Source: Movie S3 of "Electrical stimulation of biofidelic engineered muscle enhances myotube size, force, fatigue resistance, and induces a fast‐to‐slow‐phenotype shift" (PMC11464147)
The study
The authors build 3D muscle tissues from primary human skeletal muscle cells and dermal fibroblasts (20:1) in a fibrin/Matrigel hydrogel, seeded in the Biowire II platform: polystyrene microwells (5 mm long, 1 mm wide) with two parallel elastic polymer (POMaC) wires between which the tissue is suspended. They test effects of culture time, chronic electrical stimulation and a drug.

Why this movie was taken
To show a representative tissue in the platform during electrical field stimulation at 1 Hz. Single brightfield panel, 2x magnification, no fluorescent marker. The tissue is the dark vertical band in the long well; the wires cross the well near its ends. Culture age, whether the tissue had prior chronic stimulation, frame interval and scale bar are not given.

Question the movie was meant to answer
What, if anything, do the tissue and wires do during 1 Hz stimulation, and with what timing?

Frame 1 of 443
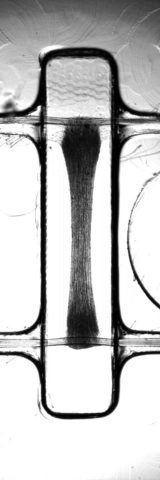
Primary human muscle cells and a small fraction of dermal fibroblasts have compacted their fibrin/Matrigel gel into a miniature muscle anchored to two elastic wires. In such cultures myoblasts fuse into multinucleated myotubes aligned along the line of tension, while fibroblasts remodel and stiffen the matrix. The fine lengthwise striations running between the wires fit that alignment, though at this magnification they cannot be resolved as individual myotubes or sarcomeres. The tissue is narrowest at mid-length and broad and dense at both ends, where cells and matrix wrap the wires; a cap of tissue protrudes beyond the lower one.

Both wires already bow gently toward the tissue, by about the same small amount, so the tissue is probably carrying passive tension from compaction and cell traction. One frame cannot separate this from active force, because the stimulus phase is unknown.

The experiment asks whether field pulses add active force. In skeletal muscle, each pulse should depolarize the myotube membrane, voltage sensors open ryanodine receptors, and released calcium lets myosin pull on actin until SERCA pumps it back. At 1 Hz, relaxation normally finishes before the next pulse, so a competent tissue should give separate twitches, each briefly bending the wires further inward, rather than a fused tetanus.

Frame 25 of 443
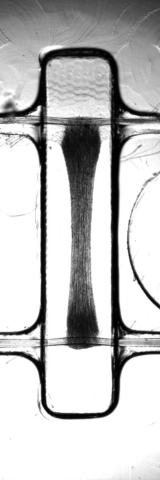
The muscle gives one complete twitch in this interval and returns to rest. The tissue is at rest through frame 8, is just starting to shorten at frame 9 and peaks by frames 12–13, when it has pulled each wire inward by about 40 µm, roughly 2.5% of its length. Its shaft becomes about 4% wider, since a roughly constant volume is packed into a shorter length. The wires are only about half released at frame 17, nearly back at 21 and at rest by 25. Both anchors are drawn inward, so the tissue is contracting along its axis rather than drifting.

Most of the shortening takes about two frames, while release is spread over about eight. That asymmetry fits rapid calcium release and cross-bridge attachment, followed by slower SERCA reuptake and cross-bridge detachment, with the stretched wires helping to re-lengthen the tissue. Calcium itself is not imaged.

The wires have the same gentle bow before and after the twitch, so that curvature at frame 1 was resting tension. One twitch cannot yet show pacing at 1 Hz.

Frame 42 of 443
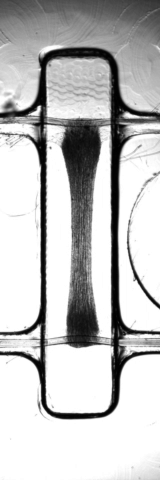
The muscle rests, then fires a second twitch, and is about half released when the interval ends. From frames 25 to 33 both wires hold their resting shape, so the previous contraction had ended before this one began. The tissue is half-shortened at frame 34 and pulls both wires furthest inward by frame 36; they remain strongly bent at frame 39 and are about half recovered at frame 42. The fast rise and slower release repeat the first twitch.

The two onsets, between frames 8 and 9 and between 33 and 34, lie about 24–25 frames apart. If each answers one 1 Hz pulse, the recording runs at roughly 24–25 frames per second, but without a frame interval or stimulus marker this remains an inference, and spontaneous twitching is not excluded.

Both wires move together, but that alone says little, because tension passes through the whole tissue to both anchors wherever it arises. Better evidence for near-synchronous activation is that texture along the whole shaft shifts in proportion from the first moment of shortening, as a field pulse reaching all myotubes at once would do. The quiet gap probably means SERCA clears calcium well before the next activation, preventing force summation.

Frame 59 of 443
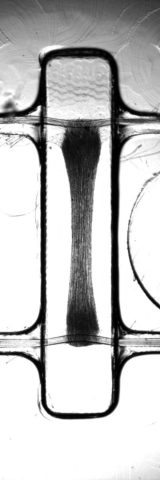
The muscle finishes relaxing from its second twitch, rests, and then fires a third. The lower wire is close to its resting bow by frame 45 and holds it from frames 48 to 57. By frame 59 the tissue has risen to about three-quarters of its full shortening and both wires are pulled inward, so force went from rest to strong contraction within two frames.

Onsets now fall at frames 8–9, 33–34 and 57–58, giving a period of about 24.4 frames. This even spacing strengthens the case for pacing by the field pulses, since spontaneous twitches are often less regular, though no stimulus marker confirms it. If the rate is 1 Hz, most shortening takes about 0.1 s and the tissue rests for at least a third of each cycle.

The wire's return to the same resting bow shows no residual tension building up, probably because calcium is cleared and cross-bridges detach before each new activation. The twitches remain separate.

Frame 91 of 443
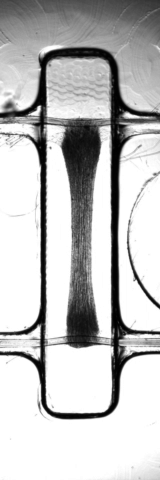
The muscle completes its third relaxation, rests, and fires a fourth twitch that is a little over half released by frame 91. Both wires are near their resting shape by frame 70, and the lower one holds steady from 73 to 82. The tissue is over half-shortened at 83 and fully shortened by 85, pulling both wires inward; a strong bend persists at 88 before easing.

Four onsets keep the period at about 24.4 frames, further supporting one response per 1 Hz pulse. If so, most shortening takes about 0.1 s, while the whole twitch lasts roughly 0.55–0.65 s. Adult human muscle twitches are briefer, and engineered human muscle bundles made from primary cells twitch about twofold more slowly than adult muscle [PMC4337710]. The long release here may likewise reflect immature membrane systems, limited SERCA uptake or slow cross-bridge detachment; cooler conditions are another possibility.

The bend at frame 59 caught only the rise, so the peak at 85 is best compared with the third twitch's peak near 61. They match, giving no sign of fatigue or potentiation. The myotubes are probably recovering excitability and calcium stores between activations.

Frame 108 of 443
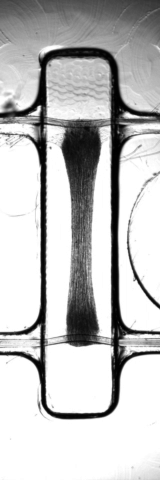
The muscle completes its fourth relaxation, rests, and then launches a fifth twitch. Almost half of the extra bend still remained at frame 91; it fades smoothly over the next few frames, and the lower wire holds its resting bow from about frames 97 to 106. By frame 108 both wires are bent sharply inward, so the tissue again went from rest to strong shortening within two frames.

Five onsets keep the period at about 24.4 frames. If each is a response to a 1 Hz pulse, this twitch's predecessor was essentially over within about 0.65 s. No motor neurons were added, so the pulses probably depolarize the myotubes directly, without a synapse, helping them contract together.

Because the wires yield like springs, the muscle both shortens and builds force during each twitch. Their repeated return to the same shape indicates recoverable elastic loading, with no visible slippage at the anchors. Calcium handling and membrane excitability probably recover enough between beats to support another strong response.

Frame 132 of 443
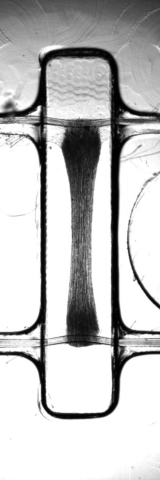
The muscle reaches the peak of its fifth contraction near frames 109–110, lets go, rests, and then starts a sixth twitch. Both wires are still strongly bent at frame 112, about two-thirds released by 116, nearly back at 120 and at rest by 124–130. By frame 132 they are drawn inward again, the lower one slightly less than at 108. Both frames catch the muscle still rising, so this is a difference in timing, not evidence of fatigue.

Six onsets keep the period at about 24.4 frames. If that is one second, the fifth twitch was essentially over within about 0.65 s.

There is no flat hold: the wires pass over a rounded peak and fall smoothly, taking about eight frames to lose most of their bend, roughly four times as long as the rise. As SERCA lowers calcium, troponin probably loses it and tropomyosin blocks actin again, while attached cross-bridges need time to let go. The slow final tail may be the last cross-bridges detaching and the viscoelastic matrix re-lengthening.

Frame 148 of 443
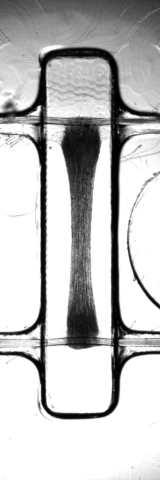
The muscle finishes building its sixth contraction, lets go and returns to rest. The lower wire is bent further at frame 135 than at 132, supporting the view that frame 132 caught the twitch still rising rather than weakened. From a peak at frame 134 the wires are still strongly bent at 137, over half released by 140, and close to their resting shape by 143, settling fully by 148. Almost all the shortening occurs between frames 131 and 134.

If the period is one second, contraction occupies roughly 0.55–0.65 s, and most of the release takes about 0.3 s. The rounded peak and slower fall repeat the fifth twitch. Myosin probably keeps pulling while calcium remains on troponin; once SERCA lowers calcium enough, the thin filaments switch off and the stretched wires re-lengthen the tissue. No new twitch begins by 148, as the established period predicts.

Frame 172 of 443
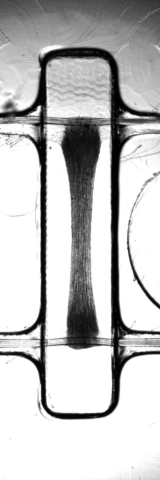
The muscle rests, fires a seventh twitch, and is fully relaxed again by the end of the interval. Both wires are at rest at frame 152. By 156 the lower wire is about half drawn in, by 158–160 both are strongly bent, at 164 nearly half of the pull still remains, and at 168 a small part of it lingers before rest at 172.

Frame 156 catches the muscle mid-rise, so shortening is graded rather than a jump. Cross-bridges probably keep accumulating, and take up slack in the compliant matrix and wires, after calcium has already been released. Staggered recruitment of myotubes could also spread the rise, and the wires cannot separate the two.

Seven onsets keep the period at about 24.4 frames. If that is one second, this twitch lasted about 0.65 s and most of its release took about 0.3 s, so the tissue lets go much more slowly than it pulls. The muscle then waits at resting tension, consistent with calcium being cleared before the next pulse.

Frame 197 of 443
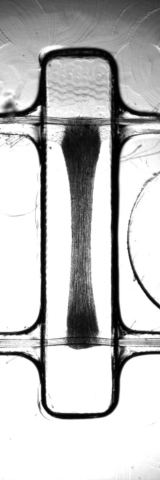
The muscle rests, fires an eighth twitch and settles back. Both wires are still slack to their resting shape at frame 176; by 180 the lower one has begun to lift, by 185 both are strongly bent, and by 189 over half of the pull is gone, with a tail lingering before rest at about 193–197.

Frame 180 catches the rise earlier than 156 did, 132 was later still, and 108 was the closest to full bend. Viewed every 24 frames, the contraction therefore appears at progressively earlier stages, so its period is slightly longer than 24 frames, about 24.4. Such a small, steady drift suggests that an external clock sets the rhythm while the myotubes respond with consistent delay.

The eighth peak is as high as earlier ones and gives no sign of fatigue. The smooth, slower release again suggests that force outlasts the calcium signal, falling as troponin loses calcium and cross-bridges detach.

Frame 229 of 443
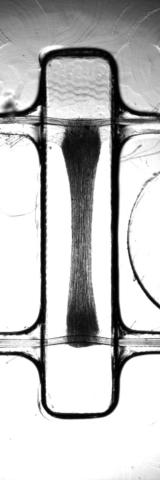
The muscle fires a ninth twitch, relaxes and then begins a tenth. After rest at frame 197, the tissue is about two-thirds shortened at 205, bends both wires most strongly near 207–208 and has clearly begun to ease by 211. About two-thirds of the pull is gone by 214, and a tail fades before rest at about 220–226. By 229 both wires are moving inward again, about halfway.

The rounded peak, followed by a longer release and tail, suggests that cross-bridge force starts to yield as calcium falls, while thin filaments switch off and the wires re-stretch the tissue.

Ten onsets fit a constant period of about 24.4 frames. Frames 205 and 229, 24 frames apart, continue the drift, the later one catching an earlier stage of the rise. Onset varies by less than a tenth of a frame around this rhythm, a few milliseconds if the period is one second, which strongly favours an external pacemaker over spontaneous twitching. The peak at 207–208 gives no sign of fatigue over these nine twitches.

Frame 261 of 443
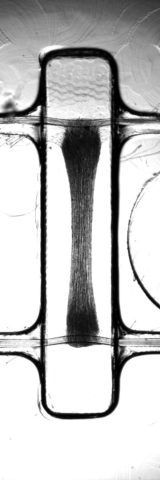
The muscle completes its tenth twitch, rests, and fires an eleventh, which is about half released by frame 261. Both wires are still partly drawn in at frame 237, nearly slack to their resting bow at 240, and steady from 243 to 252. By 255 the tissue has shortened strongly; it holds that bend at 258 before yielding.

The lower wire is bent about equally at frames 229 and 237, on the rise and the fall of one twitch, and both positions lie roughly midway between rest and the peak seen at 255–258. The twitch is therefore about eight frames wide at half height, or a third of a second if the period is one second. Force probably outlasts the calcium release because troponin and attached cross-bridges take time to let go.

Frames 237 and 261 catch almost the same stage of release, so relaxation repeats as regularly as onset. Eleven onsets allow a constant period of about 24.1–24.4 frames, which further supports external pacing.

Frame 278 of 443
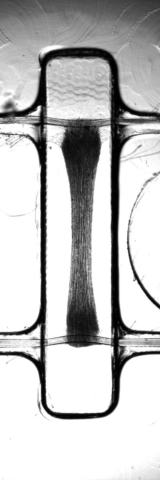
The muscle finishes its eleventh relaxation, rests, and begins a twelfth twitch, which frame 278 catches on the rise. The lower wire has almost regained its resting bow at frame 264 and holds it from 267 to 275. By 278 both wires are drawn inward again.

The lower wire is bent about equally at 261, on the fall, and at 278, on the rise, so the muscle spends about 17 frames of each cycle below half force. With the established period, that leaves about seven frames above it, or roughly 0.3 s if the period is one second, independently supporting the earlier width estimate. Twelve onsets still fit 24.1–24.4 frames.

The rest of at least eight frames is probably when SERCA has returned calcium to its store and voltage-gated channels are ready again. With a twitch this long, pulses a few hertz faster would probably arrive before relaxation finished and sum toward tetanus, which this movie does not test.

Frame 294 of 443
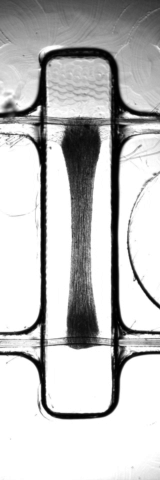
The muscle completes its twelfth twitch and returns to rest. The tissue, half-shortened at frame 278, draws both wires furthest inward near 281 and has eased slightly by 283. It is about half released at 286, nearly relaxed at 289 and steady near resting tension from 291 to 294.

The lower wire is bent about equally at 278, on the rise, and at 286, on the fall, so the muscle again stays above half force for about eight frames, roughly a third of a second if the period is one second. Most of the release is spread over six to eight frames, or about 0.3 s. Myotubes probably switch off at slightly different times, as SERCA lowers calcium and attached cross-bridges detach, while the viscoelastic matrix slows re-lengthening.

The twitch is as high as earlier ones, showing no fatigue after twelve activations. The resting bow of both wires has crept inward very slightly, by a few percent of a twitch, less than the eye would notice. That could be slow viscoelastic creep of the matrix or wires, or a trace of residual tone.

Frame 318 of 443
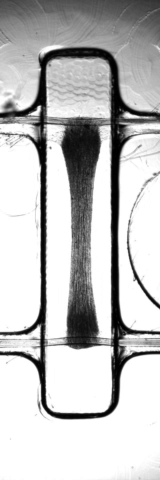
The muscle rests, fires a thirteenth twitch and returns to rest. The lower wire keeps its resting bow at frames 294–298, and early shortening has lifted it about a third of the way at 302. Both wires are strongly bent at 305–306, about half released at 310, with a faint tail at 314 that is almost gone by 318. Most of the force therefore rises within two to three frames but takes about eight to fall, roughly 0.1 s against 0.3 s if the period is one second. The onset fits the established period.

The cap of tissue beyond the lower wire rises and returns with it by the same amount, so the end wraps the wire and moves as one body with it. Collagen and other matrix, probably laid down partly by the fibroblasts, may carry myotube force to the wire through integrin adhesions. No slippage is visible, and the strong repeated bend suggests that ATP supply and calcium release are keeping up at this low rate.

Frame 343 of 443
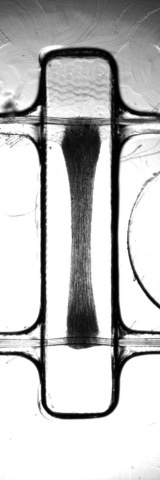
The muscle rests, fires a fourteenth twitch and is relaxed again by the end of the interval. The wires keep their resting bow through frame 325, and frame 326 shows the first faint lift. By 331 both wires are pulled strongly inward and the shaft is slightly thicker; at 335 a little under half of the pull remains, only a tenth at 339 and almost none at 343. The main contraction thus fits within about 13 frames, 0.53 s if the period is one second, with a slower tail after it. The tissue rests for at least a third of each cycle.

Frame 326 catches an earlier stage of the rise than frame 180 did, as the steady period of about 24.4 frames predicts.

Fourteen separate twitches also fit 1 Hz rather than 100 Hz stimulation. In the companion 100 Hz recording, a similar tissue holds its wires inward in one smooth, sustained pull with no separate twitches. Pulses every 10 ms presumably keep releasing calcium faster than SERCA can clear it, so contractions this slow fuse.

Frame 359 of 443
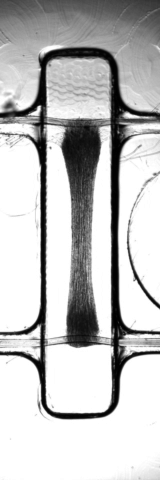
The muscle rests, fires its fifteenth twitch and is about half released at frame 359. Both wires hold their resting shape through frame 350. By 351 the tissue has already shortened about halfway; it bends both wires most strongly at 353–354, begins to ease at 356, then yields.

The lower wire is bent about equally at 351 and 359, so the muscle again stays above half force for about eight frames, a third of a second if the period is one second. This repeats the twelfth twitch, so calcium release, cross-bridge cycling and SERCA reuptake probably run through the same course each time. The rounded peak is probably where new attachment balances detachment.

Frame 326 was just after its onset and 351, 25 frames later, is further up the rise, as a period of about 24.4 frames predicts. Onset is therefore very regular, and no variable delay is needed to explain the two frames. The peak shows no fatigue.

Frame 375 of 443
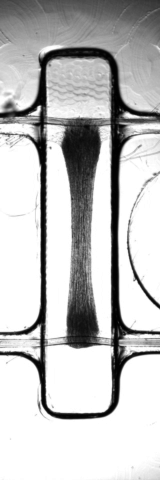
The muscle finishes relaxing from its fifteenth twitch, rests, and is just starting a sixteenth. About half released at frame 359, the lower wire has lost most of its extra bend by 362, shows only a trace at 364 and holds its resting bow from 367 to 374. By 375 both wires and the tissue cap have moved inward by about a quarter of a full twitch, right when the rhythm predicts.

The second half of release therefore takes about five frames, or 0.2 s if the period is one second, slowing toward the end. SERCA has probably already cleared most of the calcium, leaving the last cross-bridges to detach while the wires re-stretch a viscous matrix.

At 375, the myotubes have been shortening for less than a frame, and cross-bridges are probably still attaching. The tissue was about half-contracted at 351, 24 frames earlier, so this earlier stage again shows a period slightly over 24 frames. After fifteen completed twitches the resting bow has crept inward by only about 5% of a twitch, so little tension or length change has accumulated.

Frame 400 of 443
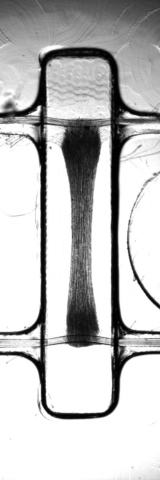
The muscle completes its sixteenth twitch, rests, and launches a seventeenth, caught about halfway up at frame 400. The strong bend at frame 379, with a peak near 378, follows the quarter-lift at 375, so most of the remaining force developed within about two frames, or 0.1 s if the period is one second. Just under half is released by 383, only a trace remains at 387, and both wires rest at 392–399.

The lower wire is bent about equally at 383, falling, and 400, rising, so the muscle again spends about 17 frames below half force, as it did between the eleventh and twelfth twitches. SERCA reuptake and cross-bridge detachment are therefore probably not slowing measurably with repeated activation.

The mid-rise stages at 278, 351 and 400 all fit a period of about 24.4 frames. Such regularity still points to field pacing, though no stimulus marker confirms it.

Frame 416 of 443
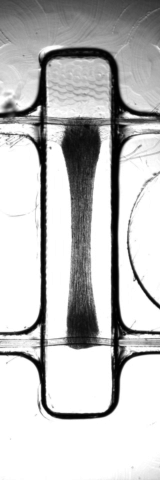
The muscle completes its seventeenth twitch and returns to resting tension. About halfway up at frame 400, it bends both wires furthest near 403, has barely eased by 405, is about half released at 408 and nearly relaxed by 411. The lower wire regains its resting bow at 413–416.

The lower wire is bent about equally at 400 and 408, so the muscle again stays near or above half force for about eight frames, a third of a second if the period is one second. The pairs 278/286 and 351/359 gave the same width, and the rising and falling stages recur at the same spacing, consistent with a period of about 24.4 frames. Release therefore keeps time with onset.

In fatiguing muscle, relaxation often slows as metabolites build up and calcium reuptake falters. The unchanged width argues against that here, so SERCA and cross-bridge detachment are probably keeping pace, with enough ATP for this light workload.

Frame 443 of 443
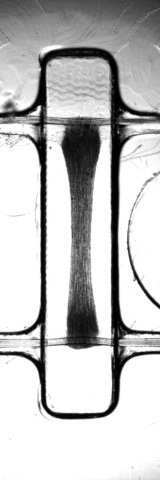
The muscle gives its eighteenth twitch and ends the movie at rest. The tissue is still relaxed at frame 421; by 425 it has shortened to about three-quarters of its full range, it peaks at 427, and both wires are still strongly bent at 429. About a quarter of the pull remains at 434, and the resting bow is back at 439–443. The peak comes about 24 frames after the last, so the final activation keeps the established rhythm. The next twitch would fall after the recording ends.

Over the whole movie, the myotubes answer with separate, evenly timed twitches of constant height, without visible fatigue or fusion. The resting position crept inward by only about 5% of a twitch, so little tone or creep built up. External pacing at 1 Hz, with SERCA clearing calcium between pulses, remains the best explanation. The movie does not show the pulses or calcium directly, and wire bending is uncalibrated here, so absolute force and response delay stay unknown.

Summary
Primary human myotubes, aligned in a compacted matrix between two elastic wires, behave as a small working muscle: they carry resting tension, twitch and re-lengthen. The tissue gives 18 separate twitches in 443 frames, the first starting near frame 9 and the last near 424, with a period of 24.4 frames. Onset departs from this rhythm by less than a tenth of a frame on average. If each period is one second, the recording lasts about 18 s.

Each twitch rises mostly within two frames (0.1 s), peaks about three frames after it starts, stays above half height for about eight frames (0.32 s) and takes about eight to lose most of its pull. It is down to a tenth by about 13 frames (0.55 s), with a slow tail to about 16. Each wire moves about 40 µm, shortening the tissue by about 2.5%. Release is thus three to four times slower than the rise, and both are smooth.

Field pulses probably depolarize myotubes directly, releasing calcium that activates cross-bridges until SERCA clears it and the wires re-stretch the tissue. Twitch height stays constant, without fusion or visible fatigue, while the resting position creeps inward by about 5% of a twitch.

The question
The tissue shortens and pulls both wires inward once per regular cycle, then returns to rest. Frame 108 shows contraction and frame 229 a twitch on the rise; frames 1, 343 and 443 show almost the same resting shape.

The movie answers clearly what the tissue and wires do, and gives the relative timing. It answers only partly whether the timing is 1 Hz: the period is constant in frames, but there is no clock or stimulus marker, so pacing and the delay from each pulse are inferred. Two companion recordings help. A tissue filmed under 1 Hz stimulation at higher magnification twitches as regularly, with a half-height width that is also about a third of its cycle. One filmed under 100 Hz gives a single smooth, sustained pull. Absolute force cannot be read from uncalibrated bending.

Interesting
1. The shaft appears to do most of the shortening, by nearly 4%, while the broad upper end moves with its wire almost as a rigid block. The ends may hold more matrix, fibroblasts or poorly aligned myotubes and act like tendons. Confidence is moderate, because texture in the dense end is faint. Mapping local strain at higher magnification and staining for sarcomeres and collagen would test it.

2. The twitch is long for human muscle, assuming 1 Hz: about 0.14 s to peak and 0.2 s to half relaxation, against about 0.11 s and 0.06–0.10 s in adult human calf muscle [PMC7757371]. Engineered human muscle bundles are likewise about twofold slower than adult muscle [PMC4337710]. Immature calcium handling or slow myosin could explain it, as could a cool bath. Confidence is moderate. Recording at 37 °C, partly inhibiting SERCA, and comparing culture ages would separate these; twitches should fuse at only a few hertz.

3. Both wires creep inward at rest by a few micrometres in total during the movie, while twitch height does not change. Viscoelastic creep of wires or matrix, or a little residual calcium and attached myosin, could cause it. I am fairly confident of the creep, not its cause. Filming a longer train and then a pause, with a calcium indicator and a myosin inhibitor, would separate active tone from passive creep.

